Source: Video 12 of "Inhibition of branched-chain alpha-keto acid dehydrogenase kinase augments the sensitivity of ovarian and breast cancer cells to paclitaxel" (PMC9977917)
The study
The authors combine paclitaxel, a chemotherapy drug that acts on microtubules, with inhibition of BCKDK, a mitochondrial kinase that restrains the breakdown of branched-chain amino acids. They use siRNA or the chemical inhibitors CMVA and DCBC, and test how cultured cancer cells respond.

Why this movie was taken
It is one of a set following individual cells under paclitaxel, alone or with DCBC. Here MDA-MB-468 breast cancer cells receive both drugs. By the methods, DCBC (100 µM) was given for 48 h, then paclitaxel (9.5 nM) was added and filming ran for 24 h. This line was chosen because its cells are flat in interphase, so rounding in mitosis is easy to see. Single panel, transmitted-light greyscale, no fluorescent marker. Images were taken every 17 min; the supplement gives 8.5 min of real time per second of video. The file holds about 46 distinct images, so it probably covers only part of the 24 h; which part is not stated. No clock or scale bar is visible.

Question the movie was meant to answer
How do the shape, division and fate of individual cells change over time when both drugs are present?

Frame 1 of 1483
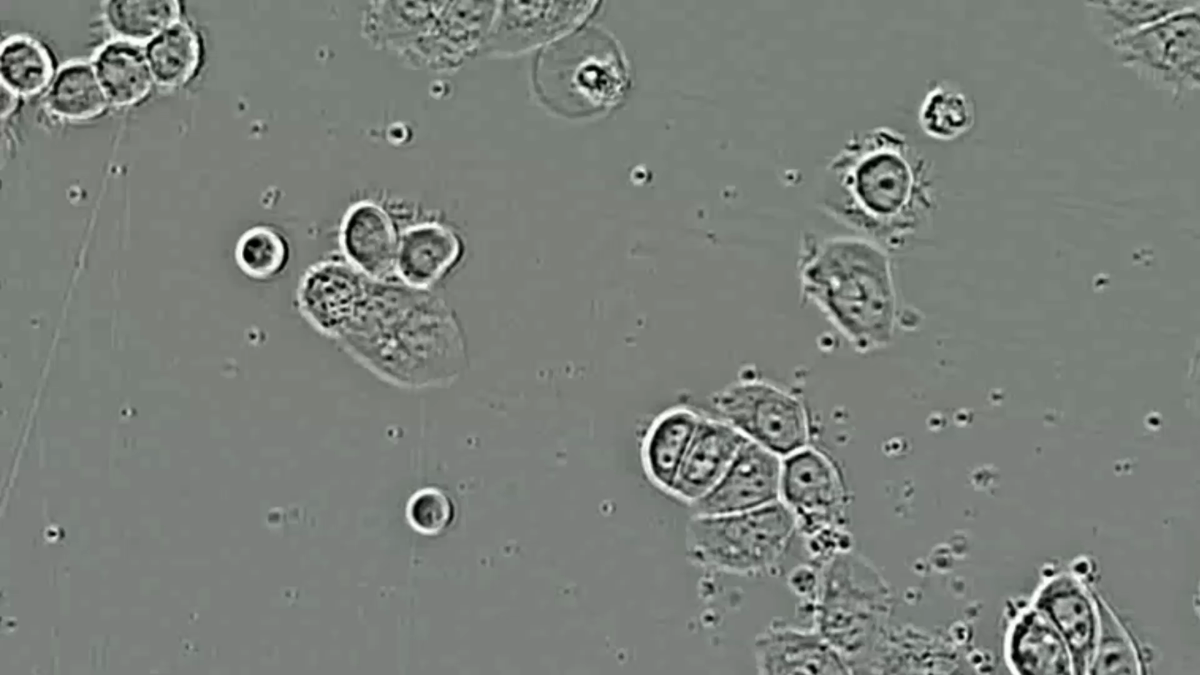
These are MDA-MB-468 breast cancer cells, an epithelial line that grows in islands, and at this moment most of them look to be in interphase. The central island has flattened cells pressed together along straight shared borders, with nucleoli visible in several nuclei, so those nuclei have not entered mitosis. Normally such a cell rounds up as its cortex stiffens and its adhesions loosen, builds a bipolar spindle, then divides and respreads. Paclitaxel stabilises microtubules and disturbs that spindle; from other work, cells may then stall, missegregate chromosomes, exit without dividing, or die. DCBC inhibits BCKDK, releasing the brake on the BCKDH complex and favouring branched-chain amino acid breakdown. The movie asks what cells do under both.

The population is sparse and already uneven. One isolated cell near the upper right has drawn in around a nucleus that still shows a nucleolus, leaving spiky fibres attached to the substrate, so it is retracted rather than clearly mitotic. Its small, lumpy neighbour is probably dying, as is a thin, spread cell at the top edge with a compact, refractile centre. Small smooth spheres could be dead or detached cells; one still image cannot exclude mitosis. Scattered vesicles suggest earlier death, but without a control or known start time I cannot assign it to either drug.

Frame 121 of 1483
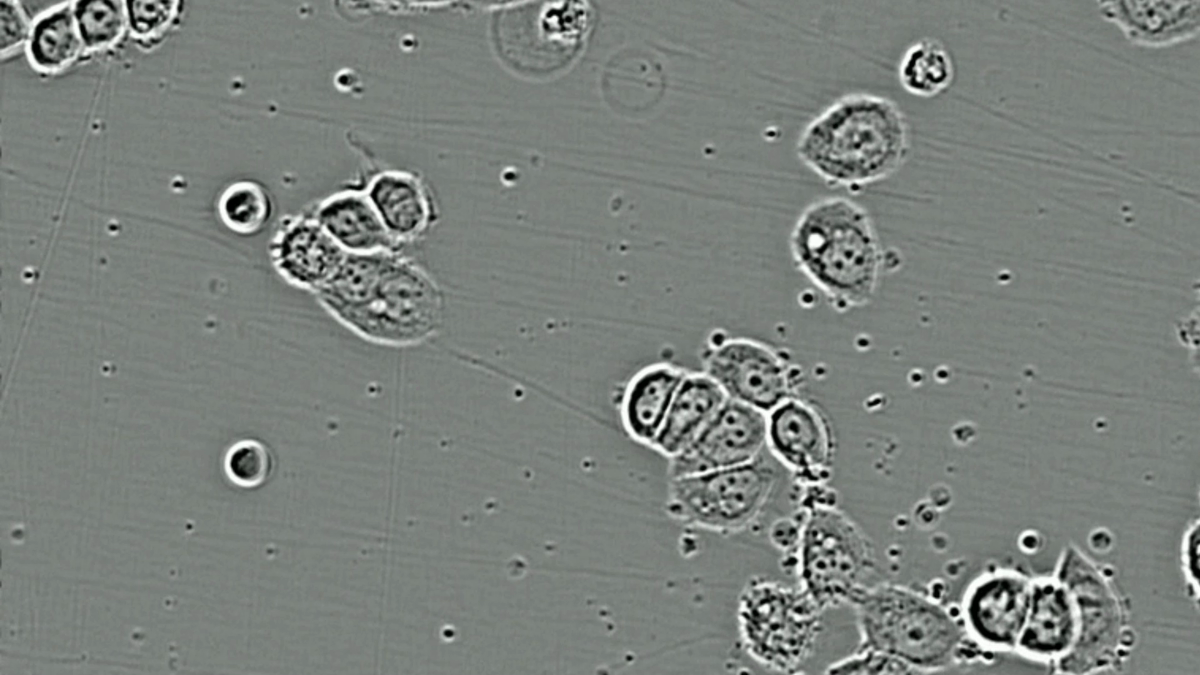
The cells are mostly remodelling their adhesions and shape rather than dividing. The isolated cell that had retracted onto spiky fibres has respread into a flat cell with a visible nucleolus, supporting a reversible adhesion change rather than mitosis. In the left cluster, the two upper rounded cells press together along a shared border, then the outer one draws away, probably as cortical contraction and cell-cell adhesion shift. The marked flat cell beside them stays spread, with nucleolus-like dark spots, so it is probably still in interphase.

Below the central island, a granular cell has drawn in with a spiky rim. Retraction, stress or early death are likelier than mitosis, since no chromosome plate shows. The bottom-right pair rounds up, then partly relaxes without visible cleavage. The lumpy cell shows no recovery, and the loose lower sphere is displaced relative to attached cells, suggesting weak or absent attachment.

Most changes came in one step alongside a field and focus shift, so their speed and drug dependence remain uncertain.

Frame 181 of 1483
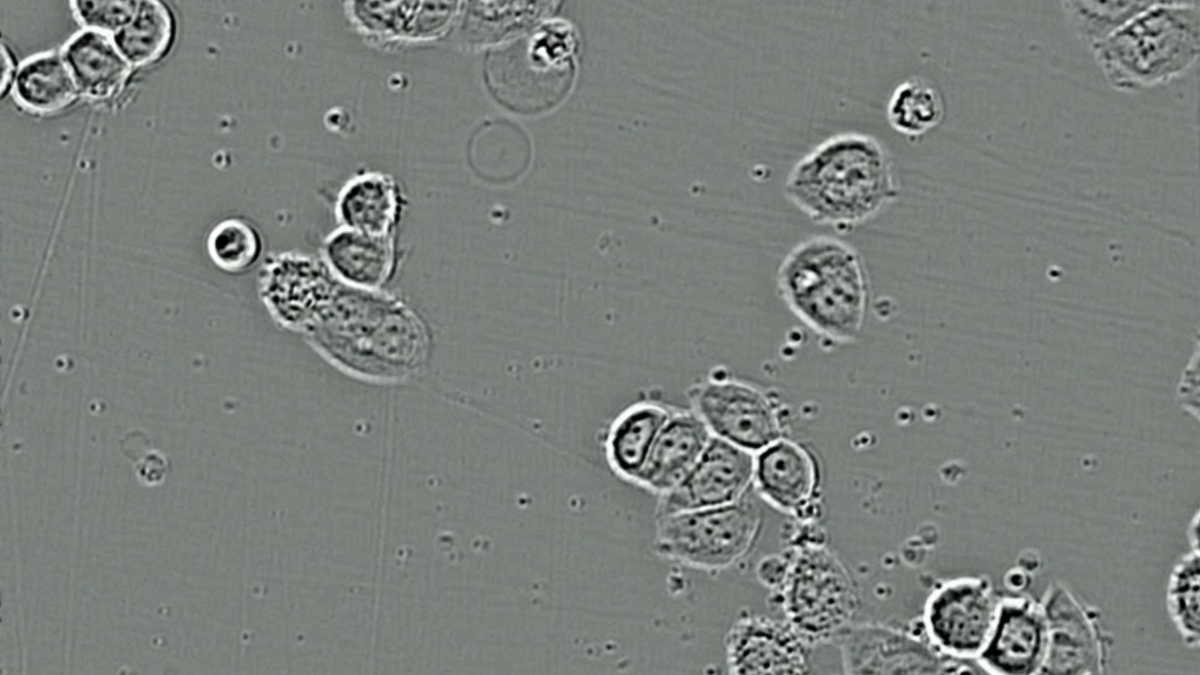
The attached cells are still rearranging contacts, and none divides. In the left cluster, the outer of the two upper cells has swung around its neighbour to sit on top of it, and its thin trailing process is gone. Probably it released a distal adhesion while keeping the cell-cell junction. The spiky cell and flat cell beside them stay attached.

Below the central island, the spread cell with clear nucleoli has become rounder and coarsely granular, like its spiky neighbour. Stress or early death is possible, but focus also changed and no chromosome plate shows. The rounded bottom-right pair still shows no furrow.

The lower loose sphere has left its place, while the upper one kept its position relative to the cluster, so only the latter seems anchored. A thin, empty-looking disc near the top also drifted freely, probably a membrane remnant. I would now read the similar smooth disc around the refractile centre as the ballooned membrane of a dying cell, not a spread cell.

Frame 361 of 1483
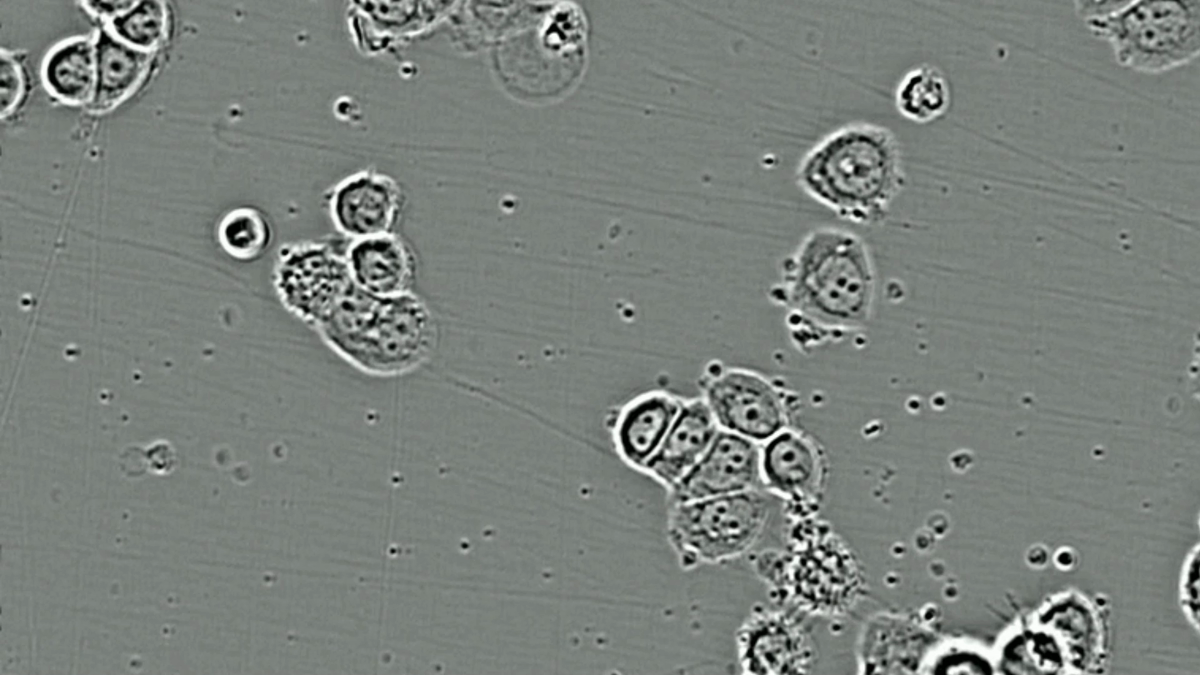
The cells keep cycling between contraction and spreading, and none visibly divides. The two granular cells below the central island show this best. First the upper one flattens until its nucleoli are clear while its lower neighbour stays spiky; one image later they have swapped, and now both are drawn in again. Because they changed oppositely in the same image, focus cannot explain it. Probably pulses of actomyosin contraction pull the edge in, then adhesions regrow. This weakens my earlier suggestion of early death and shows that the spiky, granular state can reverse, though drug stress remains possible.

The bottom-right group has shifted away from the island, and one member has drawn in with fibres trailing behind, as expected when a cell leaves adhesions attached. In the left cluster, the flat cell now shows two nucleus-like regions. It may be binucleate or two adjoining cells, but no rounding or furrow preceded this.

The refractile cell keeps its ballooned membrane without recovering, which still fits death.

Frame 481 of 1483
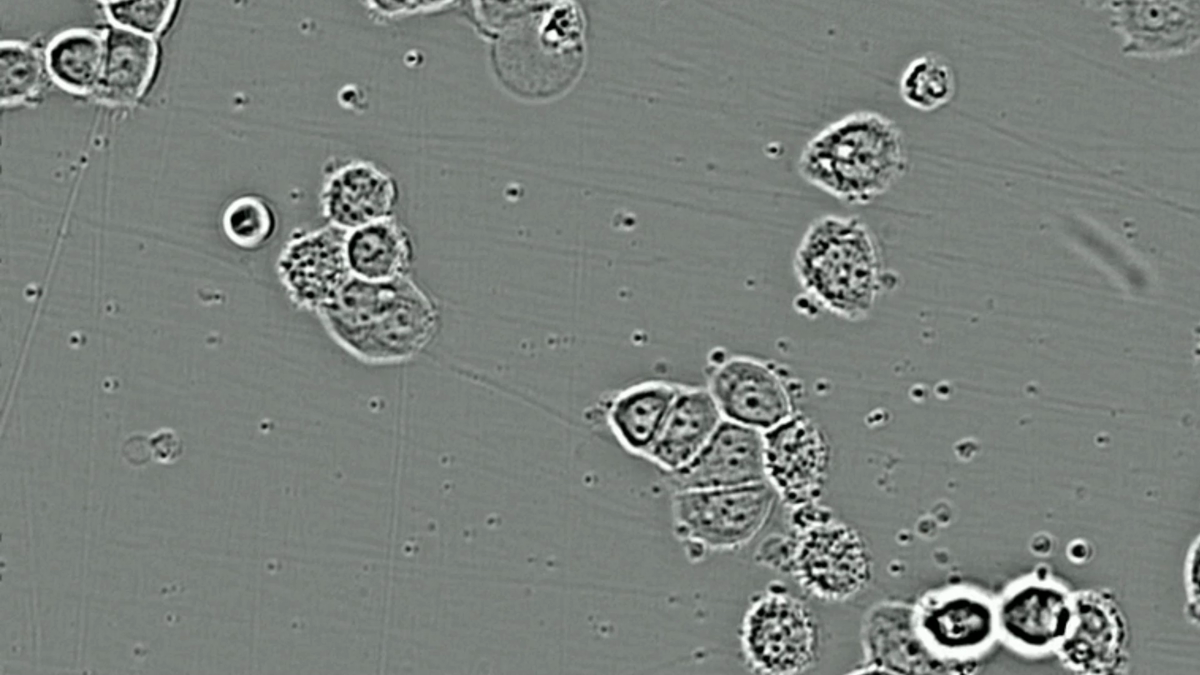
Two touching cells at the bottom right have now rounded up strongly, with a bright refractile rim and condensed-looking contents, while the neighbour on their right has become granular. This could be mitotic rounding, in which the cortex stiffens and adhesions loosen, or rounding before death. Neither shows a clear chromosome plate. They were already separate cells, so the side-by-side pair is not evidence of a division.

Elsewhere the granular state comes and goes cell by cell. The lowest island cell turned coarse, then smooth again with nucleoli visible, just as the cell on the island's right turned coarse, so focus alone cannot explain it. Their outlines changed little, which weakens my account of contraction as the sole cause; membrane folding, small blebs or vesicles probably contribute. The lower isolated cell rounded as it became granular and has stayed so. No furrow or new cell is visible.

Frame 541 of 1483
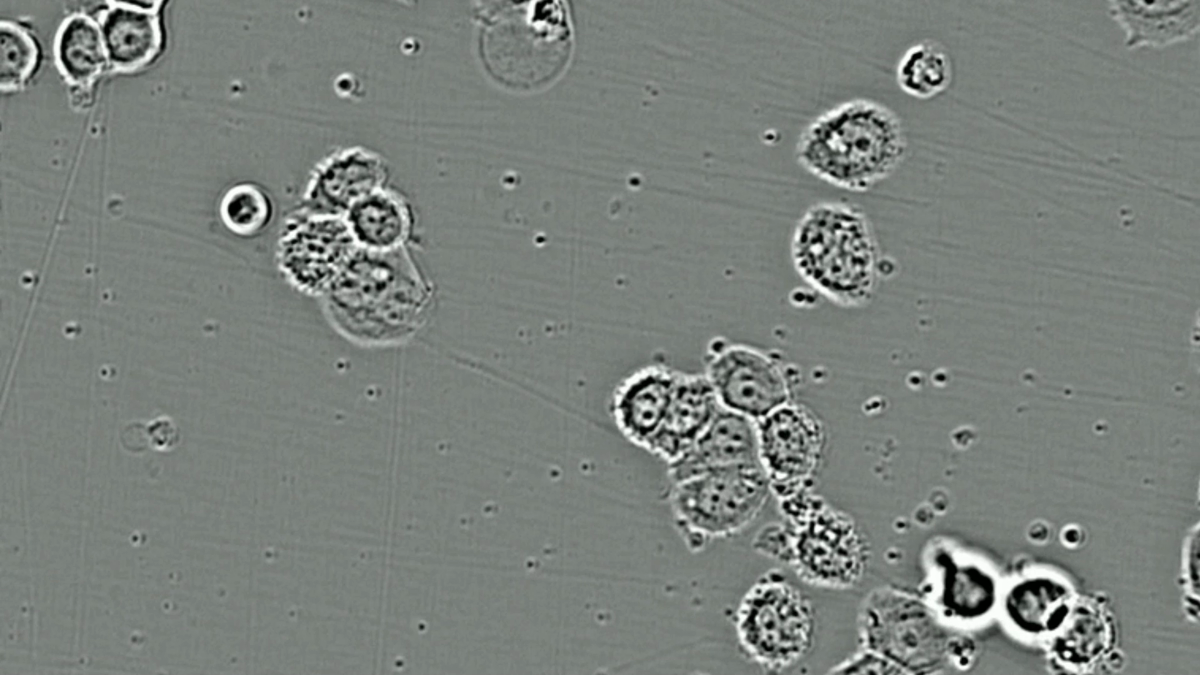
The rounded pair at the bottom right is now showing cortical instability. The left member has pushed out a broad bulge on its upper side, as happens when pressure lifts the membrane or drives cytoplasm through a weak patch of actomyosin cortex. That fits bleb-driven death, but a mitotic cell stalled by paclitaxel can bleb too. Its partner stays round and has a short dark bar beside its granular neighbour. This could be condensed chromatin seen edge-on, or just overlapping cell edges, so I would not call it a metaphase plate. Neither cell shows a furrow.

In the central island, the two leftmost cells, previously smooth and angular, have turned coarse and fringed. Their neighbour on the right has become less coarse, with a nucleolus visible again. These opposite changes support a reversible surface or cortical state, not island-wide death. In the left cluster, the top cell has broadened over its neighbours, probably by respreading. No new cells have appeared.

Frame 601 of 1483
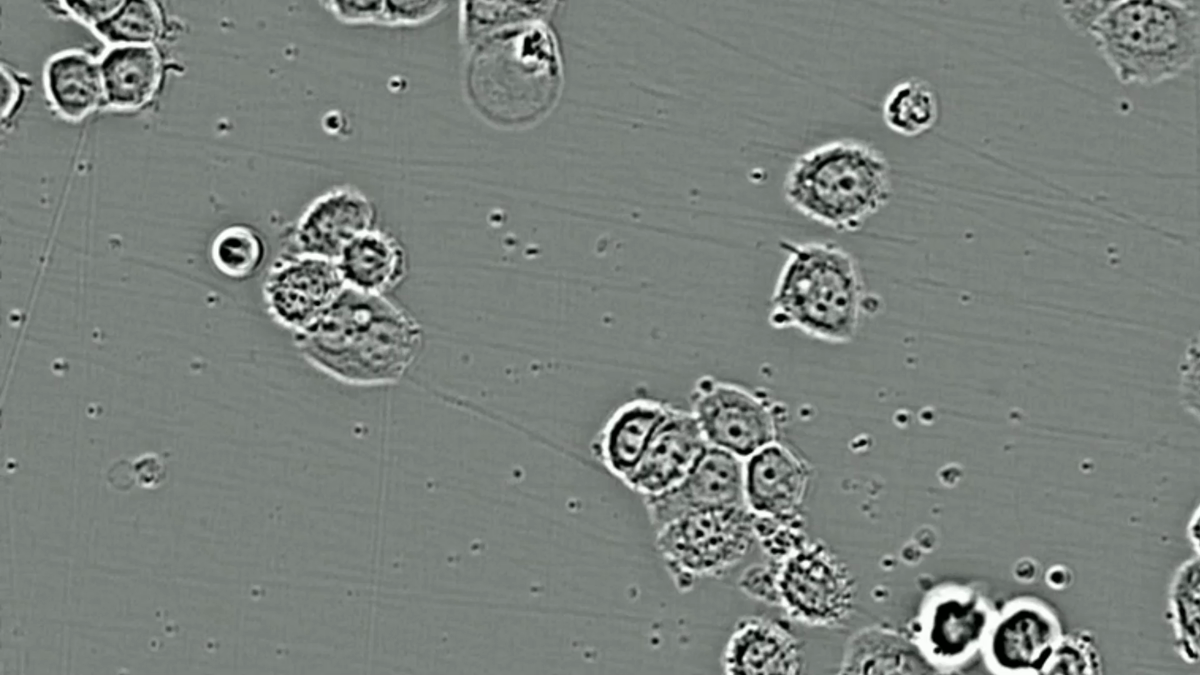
The rounded cell at the bottom right has withdrawn its broad bulge and is nearly circular again in the very next image, about 17 min later, so its cortex can still contract. In other cells, a bleb retracts when actin and myosin reassemble beneath the detached membrane. This weakens the case for bleb-driven death: a live cell, perhaps stalled in mitosis, fits as well. Its partner stays round and refractile, and neither shows a furrow or clear plate.

The lower isolated cell has regained corners, a straight edge and visible nucleoli, probably by re-anchoring its margin, so its granular phase, seen over at least half an hour, was also reversible. In the central island, the right cell and the two leftmost cells have smoothed and sharpened their borders, while the lowest has turned coarser and the spiky cell below stays spiky. These opposite, unsynchronised changes point to cell-by-cell surface and cortical activity in interphase. Cells newly visible at the top entered through the field shift, not division.

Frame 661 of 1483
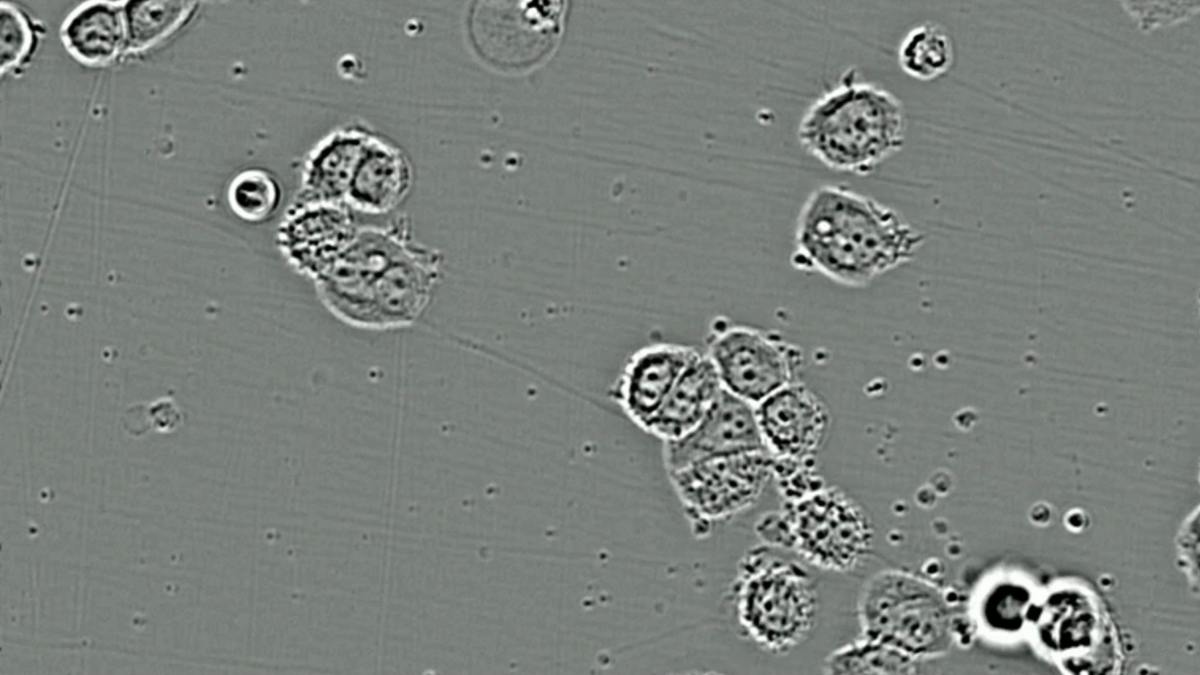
The rounded bottom-right pair is diverging, and neither cell has divided. The left cell has contracted to a smaller, very bright sphere with a dense centre, while its partner has lost its smooth circular outline and become lumpy, overlapping the flatter neighbour on its right. Both have moved away from the spread cell to their left, so their attachment is probably weak. Loss of roundness could mean slippage out of mitosis without cleavage, but blebbing or early death fits as well, and the compaction of the left cell could be either stronger mitotic rounding or dying shrinkage.

In the left cluster, the small round cell has slid off the flat cell and now lies against the upper cell along a straight shared border, so these are old neighbours, not daughters. The flat cell's vacated edge is ragged, probably with retraction fibres, and its two nucleus-like regions are clearer.

The lower isolated cell has lost its corners and drawn out a frayed tip on the opposite side, and the island's right cell has turned coarse again, continuing reversible edge remodelling.

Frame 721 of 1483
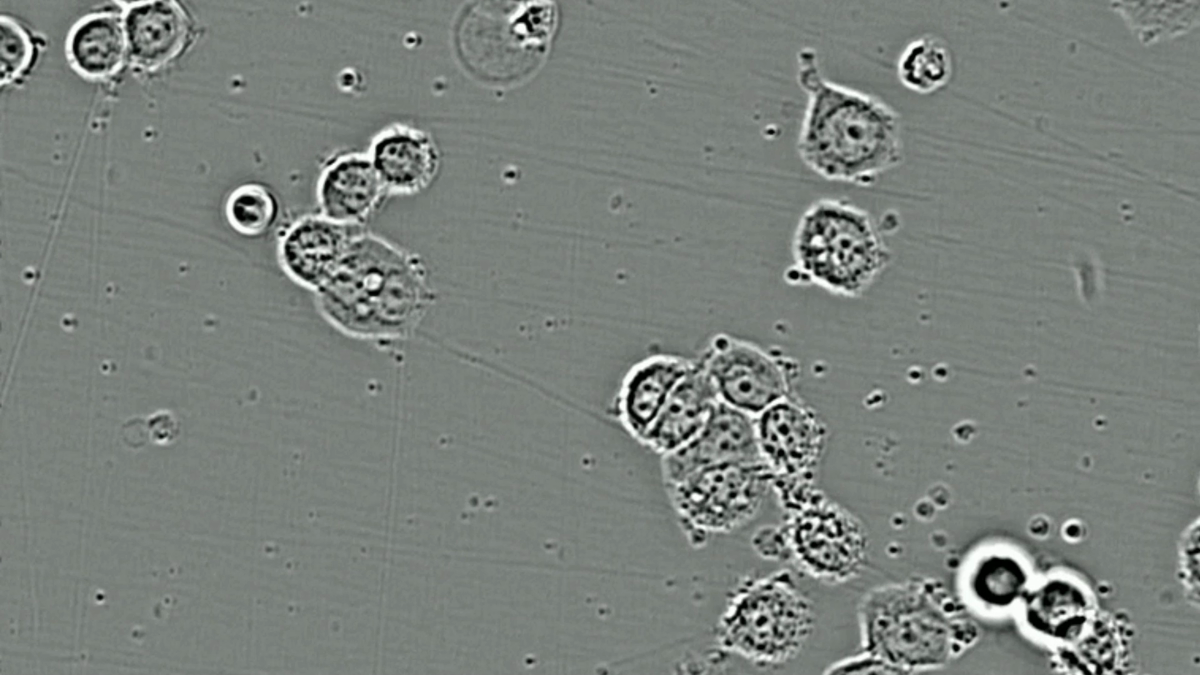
The rounded bottom-right pair is losing more of its anchorage, still without dividing. The partner that had turned lumpy is round and refractile again, and the neighbour it overlapped has become a coarse, granular cell still pressed against its edge. That weakens slippage as the reason for its lumpiness, since slipping cells in other work flatten and respread. The left cell has swung around its partner, moving most of a cell width past stationary debris, as expected with few adhesions left, and it remains a strongly refractile sphere. Mitotic arrest and rounding before death both still fit, because no plate or furrow shows.

In the left cluster, the outer upper cell has swung away from its partner, reducing their broad border to a narrow contact. Probably cortical tension now outweighs cell-cell adhesion there.

The two isolated cells have gone opposite ways. The upper one flattened, smoothed and extended a knobbed process, while the lower one withdrew its frayed tip and became coarse again. This is more of the reversible, unsynchronised interphase remodelling. The ballooned cell shows no recovery.

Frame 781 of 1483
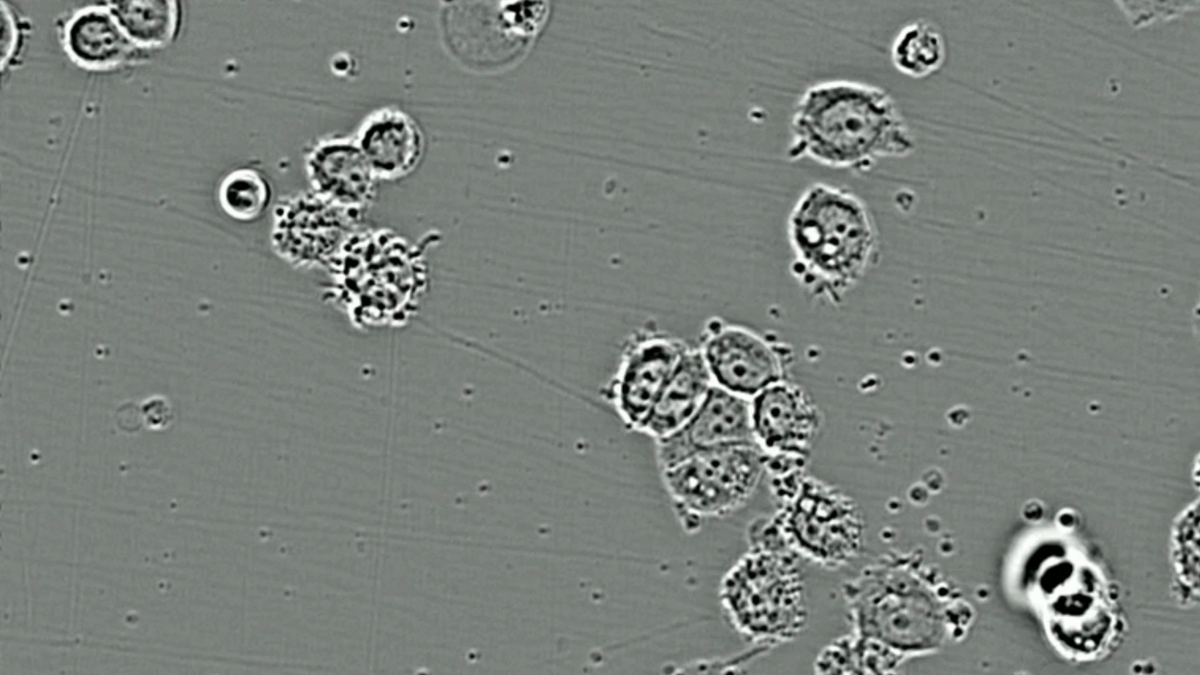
The flat cell of the left cluster has contracted abruptly, within one image step of about 17 min. Its two nucleus-like regions have disappeared beneath coarse knobs, and a curled process sticks out of its edge. Its small round neighbour has turned coarse too. Probably actomyosin is squeezing the cells and lifting blebs or folds from the membrane. This is stronger than most earlier granular episodes, so early apoptosis is possible, but similar cells have recovered; whether it respreads will help decide. Direct mitotic entry is less likely, as its outline is knobbly rather than smoothly round.

At the bottom right, the bright left cell has moved onto its partner, and the granular neighbour has rounded against them. Dark bars in the stack could be condensed chromatin, but overlapping cells can produce the same contrast, so I cannot call anaphase.

The upper isolated cell has withdrawn its knobbed process and formed side points, while the island's right cell has smoothed again, continuing interphase remodelling. Bright vacuole-like spots are larger in the lower isolated cell.

